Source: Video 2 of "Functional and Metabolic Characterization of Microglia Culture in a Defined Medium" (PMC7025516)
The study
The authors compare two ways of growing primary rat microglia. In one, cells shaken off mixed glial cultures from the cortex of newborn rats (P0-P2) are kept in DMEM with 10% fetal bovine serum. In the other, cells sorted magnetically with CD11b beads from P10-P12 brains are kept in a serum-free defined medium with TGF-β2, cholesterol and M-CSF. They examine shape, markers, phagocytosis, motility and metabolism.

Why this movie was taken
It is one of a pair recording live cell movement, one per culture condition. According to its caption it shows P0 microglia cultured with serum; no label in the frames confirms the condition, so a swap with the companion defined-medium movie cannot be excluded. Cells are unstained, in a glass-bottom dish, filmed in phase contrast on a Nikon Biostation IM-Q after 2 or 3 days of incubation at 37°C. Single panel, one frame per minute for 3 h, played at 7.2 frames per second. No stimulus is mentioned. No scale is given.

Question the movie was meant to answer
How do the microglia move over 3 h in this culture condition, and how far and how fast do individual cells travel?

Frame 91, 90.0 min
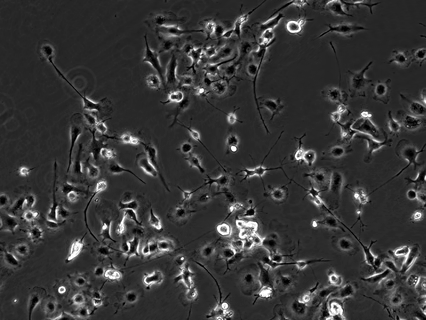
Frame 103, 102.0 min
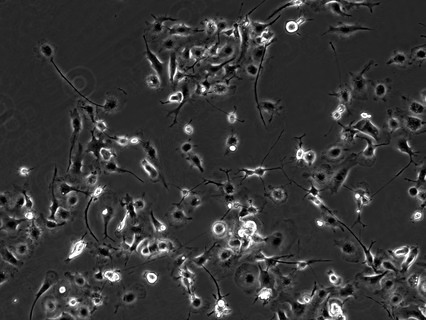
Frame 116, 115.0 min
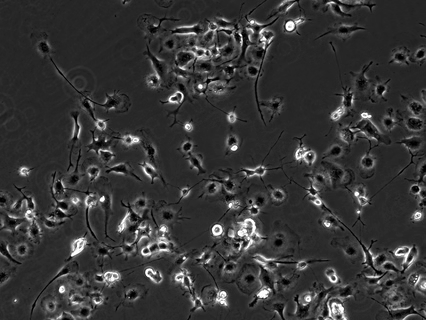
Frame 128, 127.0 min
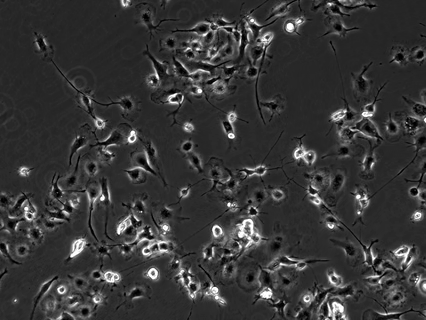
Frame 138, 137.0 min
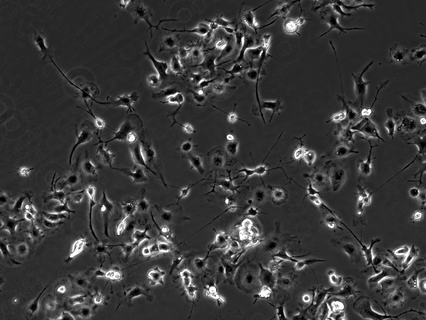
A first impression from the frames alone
Carried bright body is taken outward steadily, then returns along a decelerating curve like an elastic recoil. The bright body stays within a small area until about 77 min. It then moves outward with its carrier's wide fan until about 123 min and comes back. The return is fast from 127 to 144 min and slow afterwards, levelling off by about 162-172 min short of its origin. A decelerating return to a plateau fits release of a stretched, viscously damped tail better than steady crawling. Later the body sits near only faint cell outlines, so it may have been dropped. The carrier's attachment to the body and the mechanics are inferred.

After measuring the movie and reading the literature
Microglial cell reverses by crawling, not elastic recoil
A cultured microglial cell with a bright particle beside its body crawled outward leaving a long tail, then folded up its front, spread a new sheet on the tail side and moved most of the way back, which looks like an ordinary reversal of direction rather than a spring-like recoil.

The trip is real. A small, very bright particle beside a microglial cell body moves 38 px outward between frames 78 and 124, then 26 px back by frame 168, in a movie whose drift is below half a pixel. It is not dropped: from frame 136 to 180 the dark cell body keeps a steady place 5-7 px to its right, and the pair can be followed by eye.

On the way out, a broad fan forms around a dark process that already pointed that way, the cell body follows, and a thin anchored tail lengthens behind it. At the turn, this front narrows to a dark spike over about ten minutes. From about frame 128 a faint veil spreads on the tail side. By frames 136-140 it is a distinct curved ruffle advancing down and to the right, and the path bends that way. The old front remains as a stationary spike. Front and rear exchange roles.

Some evidence cuts against a clean crawling account. The body is already turning at frames 124-126, before the veil is unmistakable. A tail-side activity measure that first seemed strong is mostly explained by the approaching cell body: at matched positions it is not higher on return at y 200-204, and is higher only just after the turn and again at y 206-210. The lamella therefore rests mainly on what is seen in the frames. No label or tail cut is available, so cause and force are untested.

The speed curve does not rescue recoil. The return begins with minutes of acceleration, then shows two roughly steady speeds and a stop. An exponential wins in one window, but two constant speeds fit the full return better; correlated residuals prevent a firm choice.

Two other cells in the same movie carrying bright bodies also turn with a fan on the side of return, making 3 of 4 flagged tracks. In one, the fan is spread by frame 136, before its tail body moves. In the companion movie, 0 of 2 flagged tracks show the broad fan; one is a bipolar cell body sliding back.

The source paper reports only speed and distance, but its Figure 5 serum tracks visibly double back. Front collapse with the tail becoming the new front is described in Schwann cells (PMC3522601), and microglia reversing in channels in PMC3853476. This is a well-resolved example of known behaviour, of low novelty.

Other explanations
1. Passive elastic recoil of a stretched, viscously damped tail as the main driver (about 5%). For: overall deceleration; exponential fits the window 132-172 better; the basal tail thickens as it shortens (frames 134-140). Against: accelerating start, two speed levels, tau about 20 min, tail-side lamella and sideways path.
2. Mixed: tail tension or contraction starts the first few minutes, then crawling takes over (about 15%). For: in this cell the turn precedes the clear veil. Against: in the cell at (356,200) the fan comes first. Untested without a tail cut.
3. Particle dropped, or pulled by the bright neighbour (about 3%). Against: steady offset to the dark cell body through frame 180, although the cell touches that neighbour late on.
4. Drift, focus or tracking error (under 1%): drift at most 0.45 px; particle area steady at 11-18 px from frame 63 on.

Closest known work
Nearest: PMC3522601 (passages opened): cultured bipolar Schwann cells; the leading front collapses and the soma reverses, 'with the original trailing tail becoming a new leading' process or front; 2 of 16 (12.5%) control cells reversed, and some changed direction spontaneously through bipolar-unipolar shape change. Same: front collapse and tail-side takeover. Differs: Schwann cells, mainly drug gradients, no carried particle.
PMC3853476 (passages opened): primary microglia in microchannels, some 'change direction and move backward', cell bodies oscillate. Same: spontaneous reversal in microglia. Differs: confined channels, 30-min frames, no front-tail sequence in the passages read.
Left as new: only the 1-min view of the front-tail swap in unconfined microglia with a bright particle alongside; a detail, not a principle.
PMC5498622 (not opened; abstract opening): myosin II polarity in olfactory ensheathing cells. PMC3551664 and PMC3423073 (not opened; abstract openings): podosomes in migrating rat microglia.

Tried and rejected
Fits: the ranking changes with the window and residuals are correlated, so none is used as proof. Automatic front-tip detection failed because neighbours enter the strip. Tail-side activity: large boxes were confounded by neighbours; a small patch rose about tenfold, but position-matching removed most of that contrast, so it is no longer used as main evidence. Automatic dark-cell-body offset is unreliable before frame 132. Automatic out-and-back search missed the known event at threshold 130 and found it at 160, so its counts are not rates. Of six flagged tracks inspected, one is the bright neighbour beside this cell, where the tracker merges bodies and no separate front-tail swap is seen, and one in Video_1 is a rounded cell shifting among contacting cells.

